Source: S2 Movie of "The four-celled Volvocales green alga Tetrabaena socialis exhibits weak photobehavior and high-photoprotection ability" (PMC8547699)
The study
The authors compare how the four-celled alga Tetrabaena socialis and the single-celled alga Chlamydomonas reinhardtii respond to light, testing swimming behaviour, eyespot photoreceptor currents and protection of photosynthesis against strong light.

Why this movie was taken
It shows the C. reinhardtii side of the swimming comparison; a separate movie shows T. socialis. The cells are wild-type C. reinhardtii (strain CC-125 in the methods), swimming freely in buffer, unlabelled. Single panel. The methods describe dark-field microscopy under dim red light (above 630 nm), but here the cells look dark on a pink-red background, so the exact optics are unsure. Green LED light (525 nm; about 30 µmol photons per square metre per second in the methods) is switched on from the left at about 5 s, when a white arrow appears. The printed clock reads seconds and hundredths, from 0.02 to 14.97 s, over 449 frames (about 30 per second). No scale bar is given.

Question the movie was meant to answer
Does the swimming direction of the cells change when green light comes from one side, and if so, how soon and in which direction relative to the light?

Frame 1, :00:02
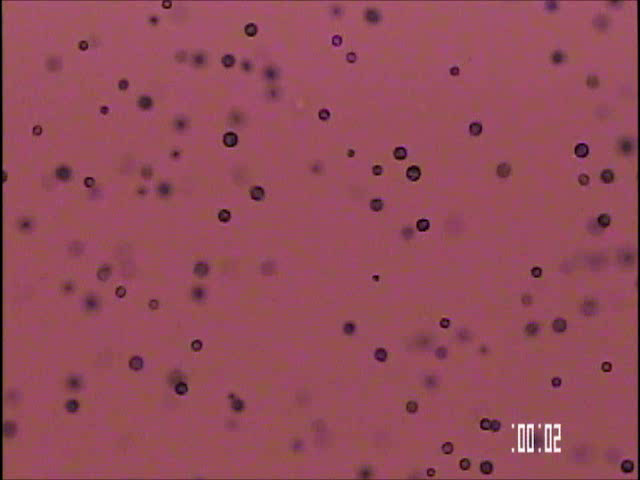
These are single *Chlamydomonas* cells suspended before any directional cue, spread across the field and through its depth, some sharp and others blurred above or below focus. They show no crowding toward the side where the light will come on. Each rounded body holds one large cup-shaped chloroplast; the range of sizes probably reflects different growth stages as well as focus.

From other work, two anterior flagella pull the cell forward with a breaststroke of roughly 50 beats per second, while the body rotates about twice a second and traces a helix. An eyespot near the cell's equator, a carotenoid reflector over channelrhodopsins in the plasma membrane, scans the surroundings as the cell turns. Side light therefore reaches the receptors as a periodic signal; the resulting currents and calcium changes alter the two flagella unequally and steer the cell. Whether it turns toward or away depends on light intensity and internal redox state.

Green light at 525 nm excites these receptors well, whereas red light above 630 nm hardly does, so the cells should now be effectively unstimulated and swimming in random directions. One still cannot confirm that: flagella and eyespots are unresolved, and headings need later frames.

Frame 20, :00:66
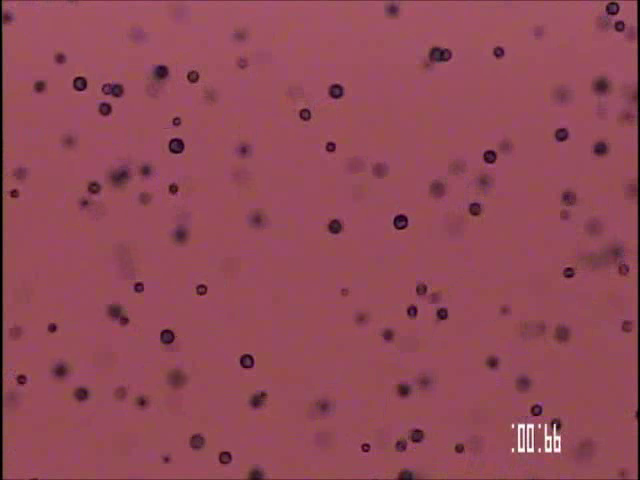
The cells are swimming under their own power with no shared heading, which supports the earlier expectation that they have no directional cue before the green light. Among cells that can be followed through the interval, one large cell moves steadily toward the future light side, a neighbour heads away from it, and others cross at steep angles. Opposite courses so close together rule out bulk flow as the main cause.

A typical well-focused cell covers five to seven body lengths in 0.64 s and the fastest about eight; the largest cells cover fewer. If a body is about 10 µm long, that is around 90 µm/s for a typical cell and about 130 µm/s for the fastest, normal for *Chlamydomonas* swimming with its flagella. Some apparent slowness may be motion through the depth: one cell blurs as it leaves the focal plane.

Several tracks bend gently without reversing. This fits helical swimming with the two flagella beating nearly in balance, but the interval spans only about one expected body rotation, too short to separate a helix from a slow turn.

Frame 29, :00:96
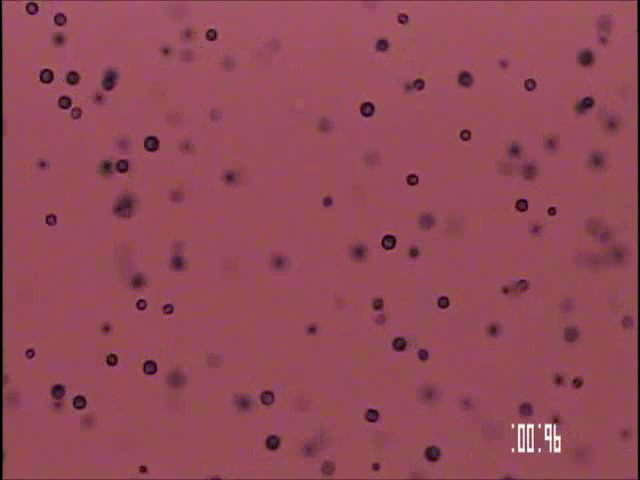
The cells keep swimming steadily without a shared heading, so the unstimulated state still holds and gives a baseline for the green light. One large cell continues toward the future light side while a smaller neighbour just below swims up and away from that side. Farther from that side, a large and a small cell cross and separate on opposing sideways courses with no obvious deflection, probably passing at different depths.

Most well-focused swimmers cover about 2 to 4 body lengths in 0.30 s, matching the earlier speed estimate and suggesting a steady forward flagellar beat. None of those followed stops or reverses, so I see no sign of a photoshock response. One sharp cell blurs as it advances, showing that cells also swim through the depth, so projected speeds are minimum values.

Another cell's path dips and then rises within the interval. This fits part of a helical turn, probably from slightly unequal flagellar strokes, but a simple course change would look similar.

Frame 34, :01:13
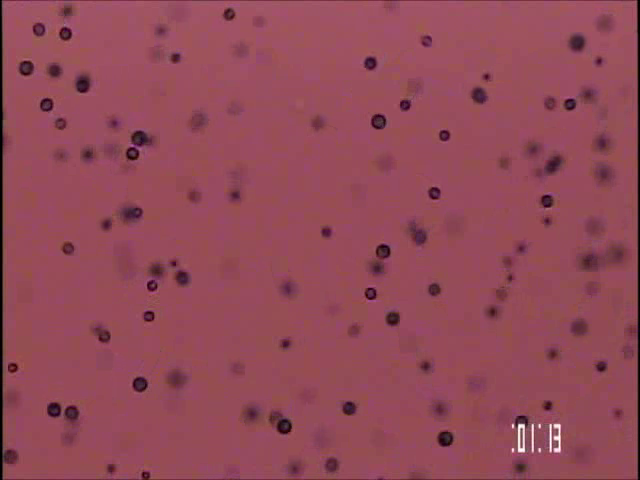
The unstimulated cells keep swimming steadily and show no shared heading. A medium-sized cell moves straight toward the future light side, one below it heads away at an angle, and a large cell above moves away while a smaller neighbour drops toward that side.

Each advances in even steps, with no visible pause or reversal. The faster cells cover about two body lengths in 0.17 s, perhaps 120 µm/s for a 10 µm body. At the expected 50 beats per second, that is eight or nine flagellar strokes, each gaining a little over 2 µm; the to-and-fro motion within a stroke is too fast to see at 30 frames per second.

Near the far side, a larger cell swims away from the future light side and draws level with a small one descending beside it; neither visibly swerves. Close passes like this give no sign of mutual steering, though the cells may lie at different depths. The interval is about a third of a body rotation, too short to judge helical paths.

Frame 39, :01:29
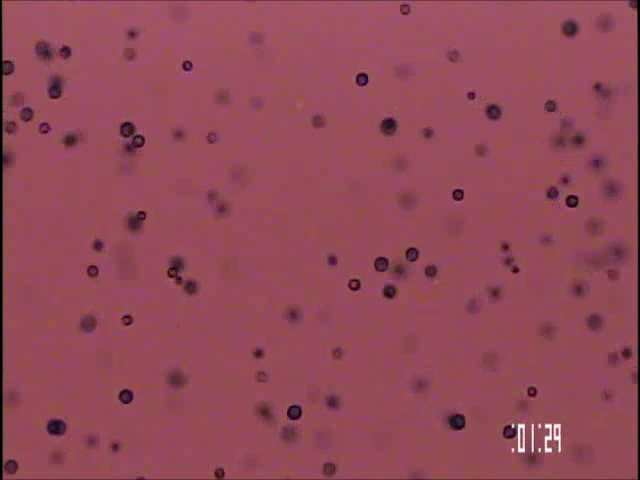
The cells keep swimming on independent headings, so the baseline without green light holds. Toward the far side, one sharp cell swims directly away from the future light side, while a smaller one above it moves toward that side. Another climbs at a right angle to the future light direction. The first and third cover about two body lengths in 0.16 s, so forward propulsion is unchanged.

The first cell's path rises slightly and then falls in a shallow arc without losing headway, which fits part of a helix, though the arc is too small and brief to prove it. A large cell advances less than a body length while its sharp rim turns into a dark blurred disc; it is probably swimming mostly through the depth rather than beating slowly.

A small cell descends onto this large cell's image, and two others near the light side converge until they overlap. None recoils, so these may be crossings at different depths; contact cannot be excluded.

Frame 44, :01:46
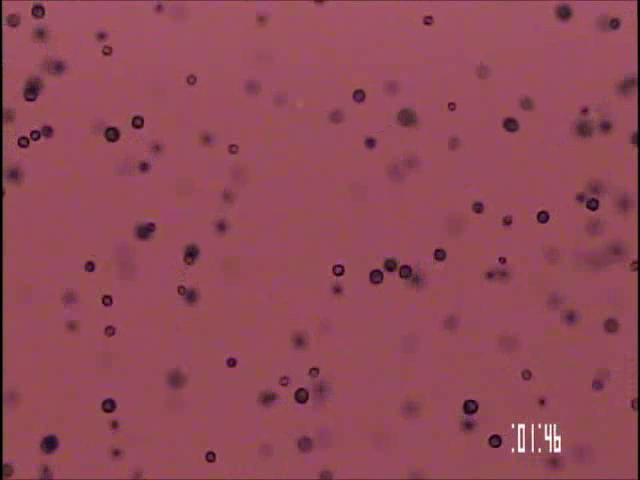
The cells are still swimming on unrelated headings, so the baseline before green light continues. Near the middle of the field, one cell climbs at a steady pace through the gap between two descending cells, and none of the three swerves or pauses. The small cell that earlier overlapped a large blurred one now emerges on its way toward the future light side, while the large cell drifts the opposite way. Their clean separation supports a crossing at different depths rather than adhesion.

Steering is clearest in a tiny cell farther from the future light side. It starts out heading toward that side, then bends by roughly 50° within 0.17 s without losing headway. A larger cell swimming away from that side also bends, more gently. Such smooth curves suggest slightly unequal pull by the two flagella, probably part of a helical path as the body rotates. A spontaneous turn remains possible, but directional green light cannot yet be the cause.

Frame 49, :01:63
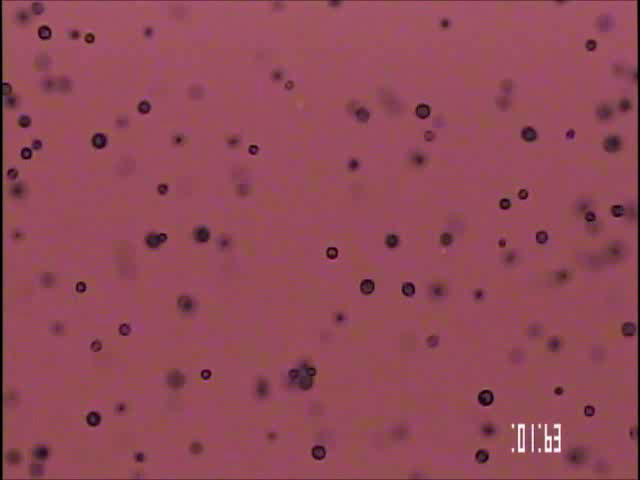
The cells are still in their unstimulated state, swimming steadily on unrelated headings, with no bias toward or away from the future light side. In the far half, one cell swims away from that side while a smaller neighbour climbs steeply ahead of it, another drops almost straight down, and a small one descends toward that side. These cells cover about 1.5 to 3 body lengths in 0.17 s, so propulsion is unchanged.

Low in the field, two small cells approach head-on, overlap and part on their original courses, as a large cell rises and a blurred one descends onto the same spot. The result looks like a cluster, but their unbroken motion and different sharpness favour crossing at different depths. A small cell and a large blurred one nearer the light side instead travel together; shared heading and attachment both remain possible.

One cell's descent bends smoothly away from the future light side, probably part of a helix. A large blurred cell sharpens as it moves sideways, apparently swimming into the focal plane.

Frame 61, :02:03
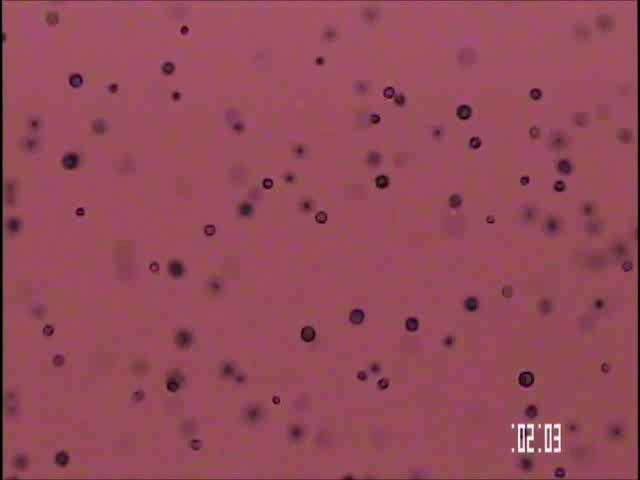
The cells keep swimming on unrelated headings, and two of them now give the clearest sign so far of helical swimming. These two start side by side in the far half of the field. One climbs at a right angle to the future light direction, its path swaying gently from side to side; the other swims away from that side in shallow steps, rising, levelling and rising again. Both undulate about once in 0.40 s without losing headway, close to the expected two rotations per second, so each is probably rolling as it swims, the motion that will let its eyespot scan for light. They cover four to six body lengths, so propulsion is unchanged.

The cluster low in the field breaks up in several directions, supporting crossing at different depths. Nearer the light side, the small cell and large blurred one that travelled together swap sides and separate, which argues against lasting attachment.

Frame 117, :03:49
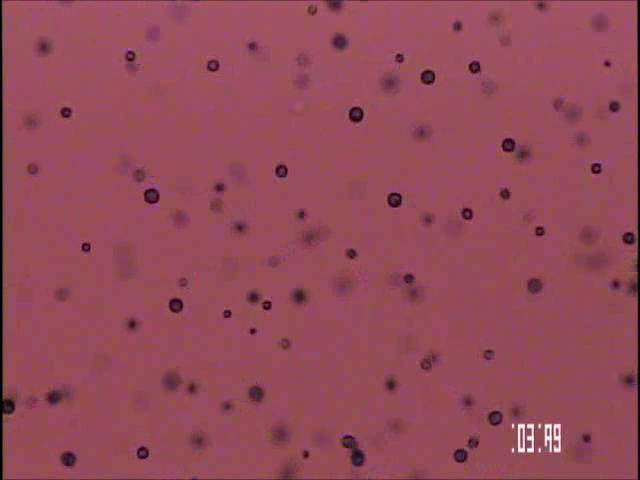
The cells keep swimming persistently without green light, each holding its own heading for about 1.9 s (the printed clock appears to read 3.89). One large cell climbs about 14 body lengths at right angles to the future light direction, swaying slightly, while a neighbour descends about 9 on a nearly straight line. Others swim away from the future light side, and one large cell in the far half appears to curve toward it, so the population still shows no obvious bias.

At roughly two body rotations per second, the interval spans about four turns. Such straight average courses suggest that flagellar imbalances largely cancel over each rotation; that makes any sustained bend after light-on more meaningful. The descending neighbour stays fairly sharp, so its slower progress probably reflects weaker propulsion rather than steep swimming through the depth.

Another cell starts blurred, sharpens, then blurs again as it descends away from the light side, most simply by swimming through the focal plane.

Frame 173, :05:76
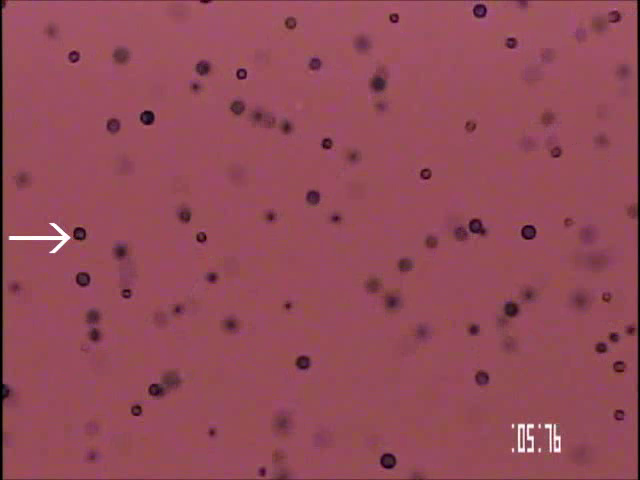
The green light has now come on, at about 5.1 s by the arrow, but the population has not yet changed course. In the first 0.7 s about half of the cells that can be followed gain ground toward the light (26 of 51), the same split as in the seconds before. In the far half, several small cells advance together away from the light, and at least two of them were already angling that way before light-on; two large cells low in the field also swim away, both on courses held from before.

Individual paths bend in both directions. One mid-field cell that was swimming toward the light curves over about 0.6 s until it runs nearly across the beam, while other cells bend toward the light. Such bends also occur without light, so neither attraction nor avoidance can be read yet.

None of those followed stops or reverses, and swimming speed stays near baseline, so the light has not triggered an obvious photoshock.

Only about one body rotation has passed since light-on, so most eyespots have scanned the light once. In other work, positively phototactic cells reorient with a time constant of about 1 s as small flagellar imbalances add up over successive rotations (PMC7616094), so a lag here is expected.

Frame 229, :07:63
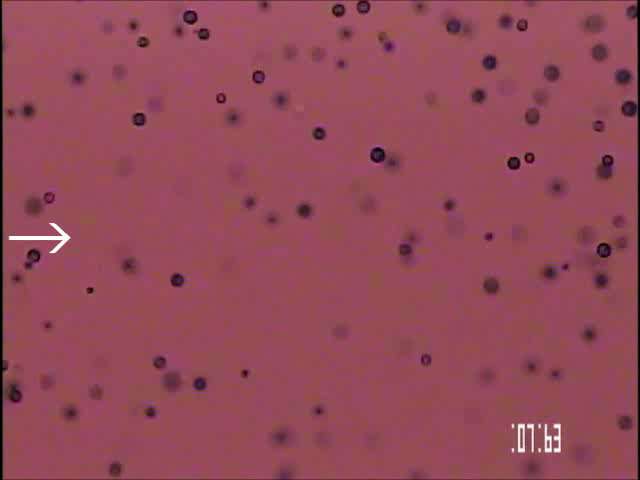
The population turns toward the light during this interval. Between 5.8 and 6.7 s a slight majority of the cells followed gain ground toward it (36 of 62); between 6.7 and 7.6 s most do (38 of 48), and only four still head nearly away. Positive phototaxis has therefore emerged about 1 to 2 s after light-on.

The steering is visible in single cells on the near side. Two that begin by descending across the beam bend toward the light until they slant 35 to 50° off it, and a third that climbs slightly away from the light bends in the same sense. Turns toward the light from both upward and downward courses argue against drift. Other cells hold lightward runs: one in the far half swims almost straight toward the light for about 1.8 s, covering some 18 body lengths, and two large cells approach on diagonals.

The response is not universal. Two cells climb nearly at right angles to the beam for over a second, and a few keep swimming away. None of those followed stops or reverses, and speed stays at baseline, so steering changes while propulsion continues.

At one to two rotations per second, each eyespot has probably scanned the light only two to five times. Small flagellar corrections summed over those turns would produce this gradual swing.

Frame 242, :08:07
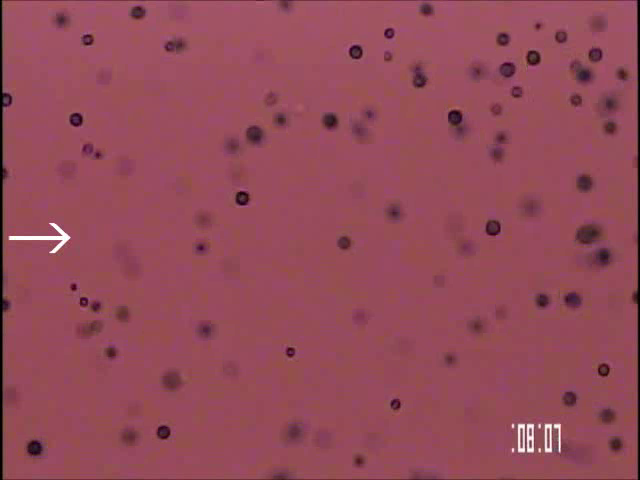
Positive phototaxis is now plain across the population: about 3 s after light-on, some four in five of the cells I can follow (41 of 50) are gaining ground toward the light. Several in the near and middle parts of the field run almost straight up the beam, each covering about four body lengths in 0.44 s, while many in the far half approach it on diagonals. Opposite vertical components among these diagonals argue against simple drift.

Steering is visible too. A small cell low in the field first swims across the beam, then bends toward the light without slowing, and a larger cell lower down bends similarly.

Probably, repeated eyespot scans have kept biasing the two flagella until headings point near the source; there the light signal varies less per rotation, allowing straighter runs. Alignment remains incomplete: one large cell climbs across the beam, and another descends while angling away.

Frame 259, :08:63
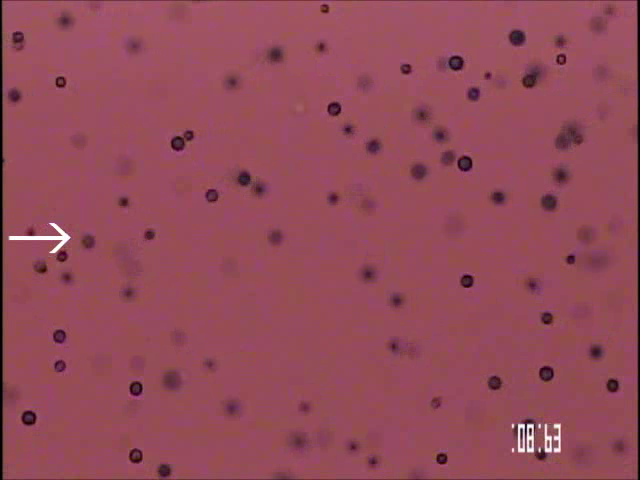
Positive phototaxis holds, but the cells are biased toward the light rather than tightly lined up on it. In mid-field, one medium cell and a small one lower down run almost straight toward the source, as does a cell in the far half. Each covers about five body lengths or more in 0.56 s, close to the speed before light-on, so the light seems to be changing steering more than propulsion.

Correction is still going on. A cell low in the far half starts on a climbing diagonal, then flattens onto the beam. Others drift off axis: one large cell slants toward the light, then bends to descend across it, slowing and blurring as it probably tips into the depth. Another approaching cell's climb steepens.

The interval spans only about one expected body rotation, so some bends may be parts of a helix. Weak or noisy flagellar correction could also explain the spread; a few cells still cross the beam.

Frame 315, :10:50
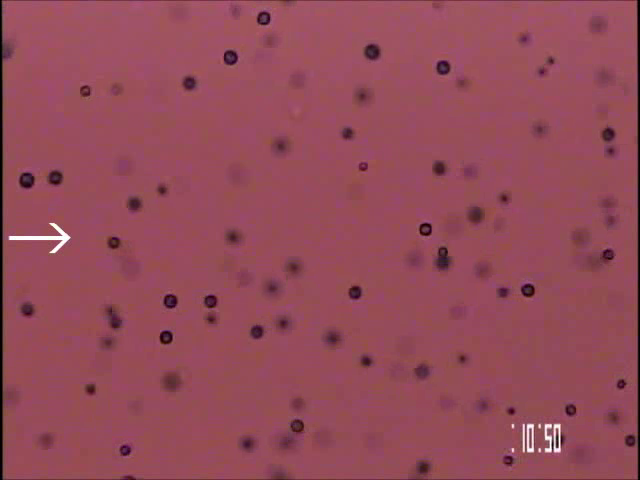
The cells are still biased toward the green light about 5.5 s after it came on, and some now hold that course long enough to rule out a chance half-turn of the helix. One sharp cell in the far half swims almost straight up the beam throughout, covering about 19 body lengths in 1.87 s. That is near 100 µm/s for a 10 µm body, so its propulsion matches the baseline. Over roughly four expected body rotations, its two flagella must have pulled nearly in balance on average. Other far-half cells approach on descending diagonals.

Response differs between individuals. Near the light side, a large cell climbs about 18 body lengths nearly at right angles to the beam without correcting. It may be weakly responsive, or its left and right flagellar signals may be poorly balanced; the frames cannot say which.

No crowd forms toward the light, probably because cells swim out of this small field and others enter.

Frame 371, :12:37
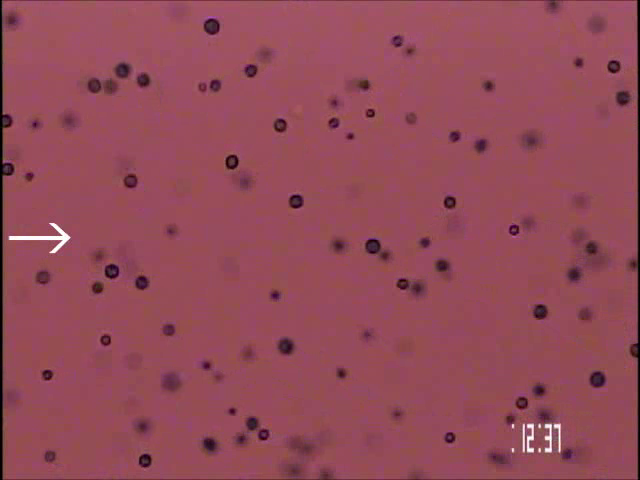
Positive phototaxis is sustained about 7.4 s after light-on, but many cells hold oblique headings rather than aligning fully. One large cell runs almost straight toward the light for about 10 body lengths in 1.87 s. In mid-field, one cell descends and another climbs toward the light, crossing closely without visible deflection. Their opposite slants again argue against drift.

Correction can be slow. Of two cells descending together toward the near side, one starts almost straight across the beam, then bends gradually toward the light; its neighbour keeps a steep, lightward diagonal throughout. Over roughly four expected rotations, this suggests a weak steering bias from each eyespot scan, perhaps limited by light intensity or receptor adaptation.

Two other near-side cells climb across the beam without turning toward it, so individual differences persist. A blurred large cell sharpens while approaching the light, so its seemingly slow progress of about seven body lengths partly reflects swimming through the depth.

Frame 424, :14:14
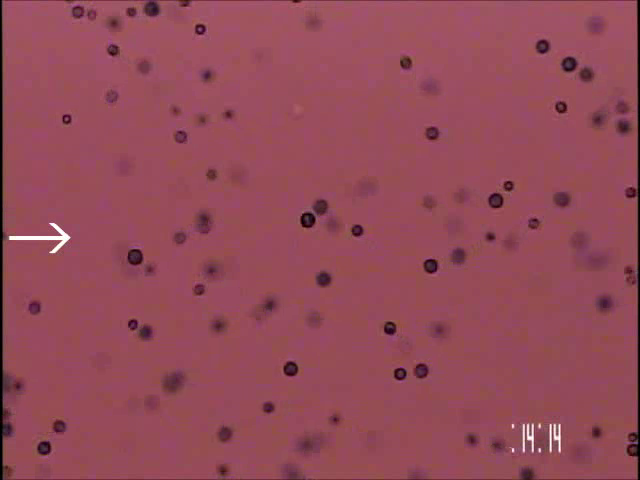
Positive phototaxis is stronger about 9 s after light-on: nearly all cells that can be followed gain ground toward the source (54 of 57), most within 60° of it. Three large cells approach it throughout: one climbs about 17 body lengths on a steady diagonal, another climbs about 11 lengths more slowly, and one from the far half descends until it leaves the field. Their consistent lightward component, with opposite slants, fits individual steering rather than drift. The fastest matches baseline speed, so strokes have not obviously weakened under continued light.

The clearest correction is in a large mid-field cell. It makes little net progress for about 0.8 s, then arcs upward and bends onto the beam, gaining speed toward the light. It stays fairly sharp, so swimming through the depth is less likely to explain all of the delay; a temporary drop in flagellar propulsion followed by renewed asymmetric pull is plausible.

Alignment is still loose: a near-side cell descends about 14 lengths at roughly 60° to the beam without correcting. Over several expected eyespot scans, this suggests a weak or imbalanced steering response in that cell, not just a helical swing.

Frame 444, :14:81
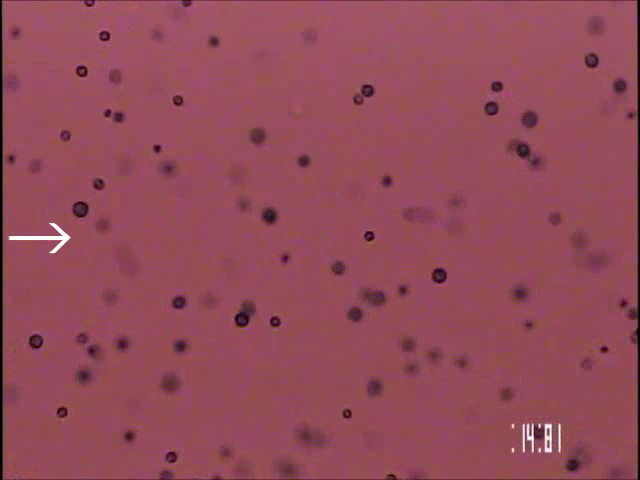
Positive phototaxis holds almost 10 s after light-on, with steering still being corrected cell by cell. The clearest case is a large near-side cell that climbs a diagonal, then flattens smoothly toward the light over about five body lengths without losing speed. A large cell in the far half does the opposite: it starts lightward, then its descent steepens. The interval spans only about one expected body rotation, so helical swing could contribute to either bend.

In mid-field, a pair descends lightward while another cell climbs lightward across their path, so the shared bias still comes from swimming rather than drift. One large cell approaching the light slows and blurs, probably tipping into the depth. Near the light edge, another sharpens as it swims away, so alignment remains incomplete.

Flagellar propulsion shows no general decline: several cells cover about six lengths in 0.67 s. Persistent steering does not mean that the eyespot pathway fails to adapt. In other work the flagellar response adapts within about 0.8 s of a step in light (PMC7616094), and body rotation keeps renewing the signal for any cell that is off the beam.

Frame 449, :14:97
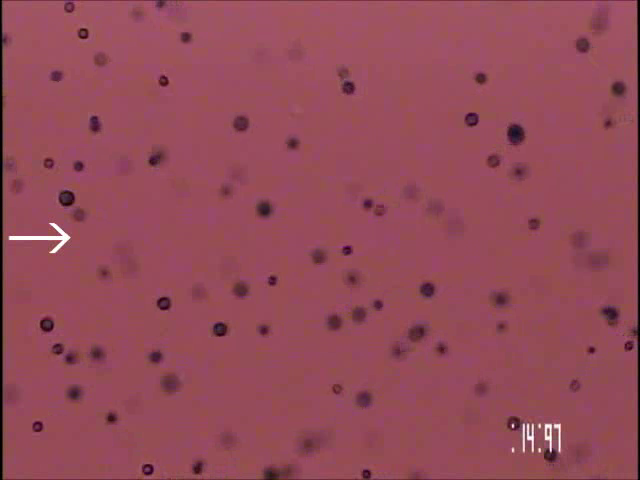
At the end of the movie the population is still in positive phototaxis, and the bias is strong. Nearly all the cells that can be followed (44 of 45) advance with a component toward the light in 0.16 s. In mid-field, one sharp cell runs almost straight up the beam while its neighbours approach on climbing or descending diagonals.

This interval is about a third of a body rotation, so part of the slant is probably helical swing rather than a steering error. One large near-side cell still climbs away from the light, so the response is not universal.

Small cells cover about two body lengths and large ones one to one and a half, so propulsion remains near baseline. Two far-half cells converge until they overlap, but their depths are unknown.

Overall, unstimulated cells swam without a shared heading. A lightward bias appeared a little over 1 s after light-on, most cells shared it by about 2 s, and it tightened until about 9 s. That gradual course probably reflects steering accumulated over several eyespot scans, with flagellar imbalance redirecting cells while propulsion continues.

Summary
*Chlamydomonas* swims by the pull of two flagella and, from other work, rolls once or twice a second as it advances (PMC7617974), so its eyespot scans the surroundings and turns side light into a periodic signal that can unbalance the flagella. Before the green light (0.02 to about 5.1 s), the cells swam steadily on unrelated headings, typically at about 90–100 µm/s if a body is 10 µm long. Two paths swayed about once in 0.4 s, which fits helical rolling. The arrow marking the light appears at about 5.1 s. For the next 0.7 s or so headings stayed mixed, with about half the cells gaining ground toward the light. The lightward share then rose to roughly three quarters by 7.2 s, to more than four fifths by 8.3 s and to about 95% by 14 s, although many cells stayed oblique and a few crossed the beam or swam away. Swimming speed stayed at baseline and no reversals were seen after light-on, so the light changed steering rather than propulsion and caused no obvious photoshock. No crowd formed near the source, probably because cells swam through the small field.

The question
Yes: swimming direction changes, and the cells turn toward the light. Before light-on the lightward share stayed between about 36 and 53%. It rose clearly above that range at about 6.2 to 6.4 s, a little over 1 s after the arrow. Average alignment with the beam reached half its final level at about 7.0 s, 2 s after the arrow, and was still tightening several seconds later. Cells turned toward the light from both upward and downward courses, and opposite slants among approaching cells argue against drift. Three limits remain: the light is timed only by the drawn arrow, swimming through the depth is hidden, and this is one field, so the latency of single cells is less certain than that of the population.

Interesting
First, the population reoriented gradually, over roughly two to four expected body rotations. Positively phototactic cells tracked in three dimensions elsewhere turned with a time constant of about 1 s (PMC7616094), which fits small corrections added at each eyespot scan; staggered responses could also contribute. Confidence in the time course is good, in the cause moderate. Tracking single cells at high frame rate, across light intensities, would separate gradual turning from staggered onset.

Second, some cells ran long, steady courses across the beam without correcting, including one for about 18 body lengths by 10.50 s. They may have weak photoreceptor signalling or poorly matched flagellar responses. That they differed is fairly certain over these intervals; the cause is a guess. Repeated light from alternating sides, followed by eyespot and flagellar imaging of the same cells, would show whether the difference is stable.

Third, one large cell made little progress for about 0.8 s before 14.14 s, then arced toward the light. Flagellar beating may have dropped briefly before steering resumed. Confidence is low, since swimming through the depth could contribute. Three-dimensional tracking with flagellar imaging would test this.

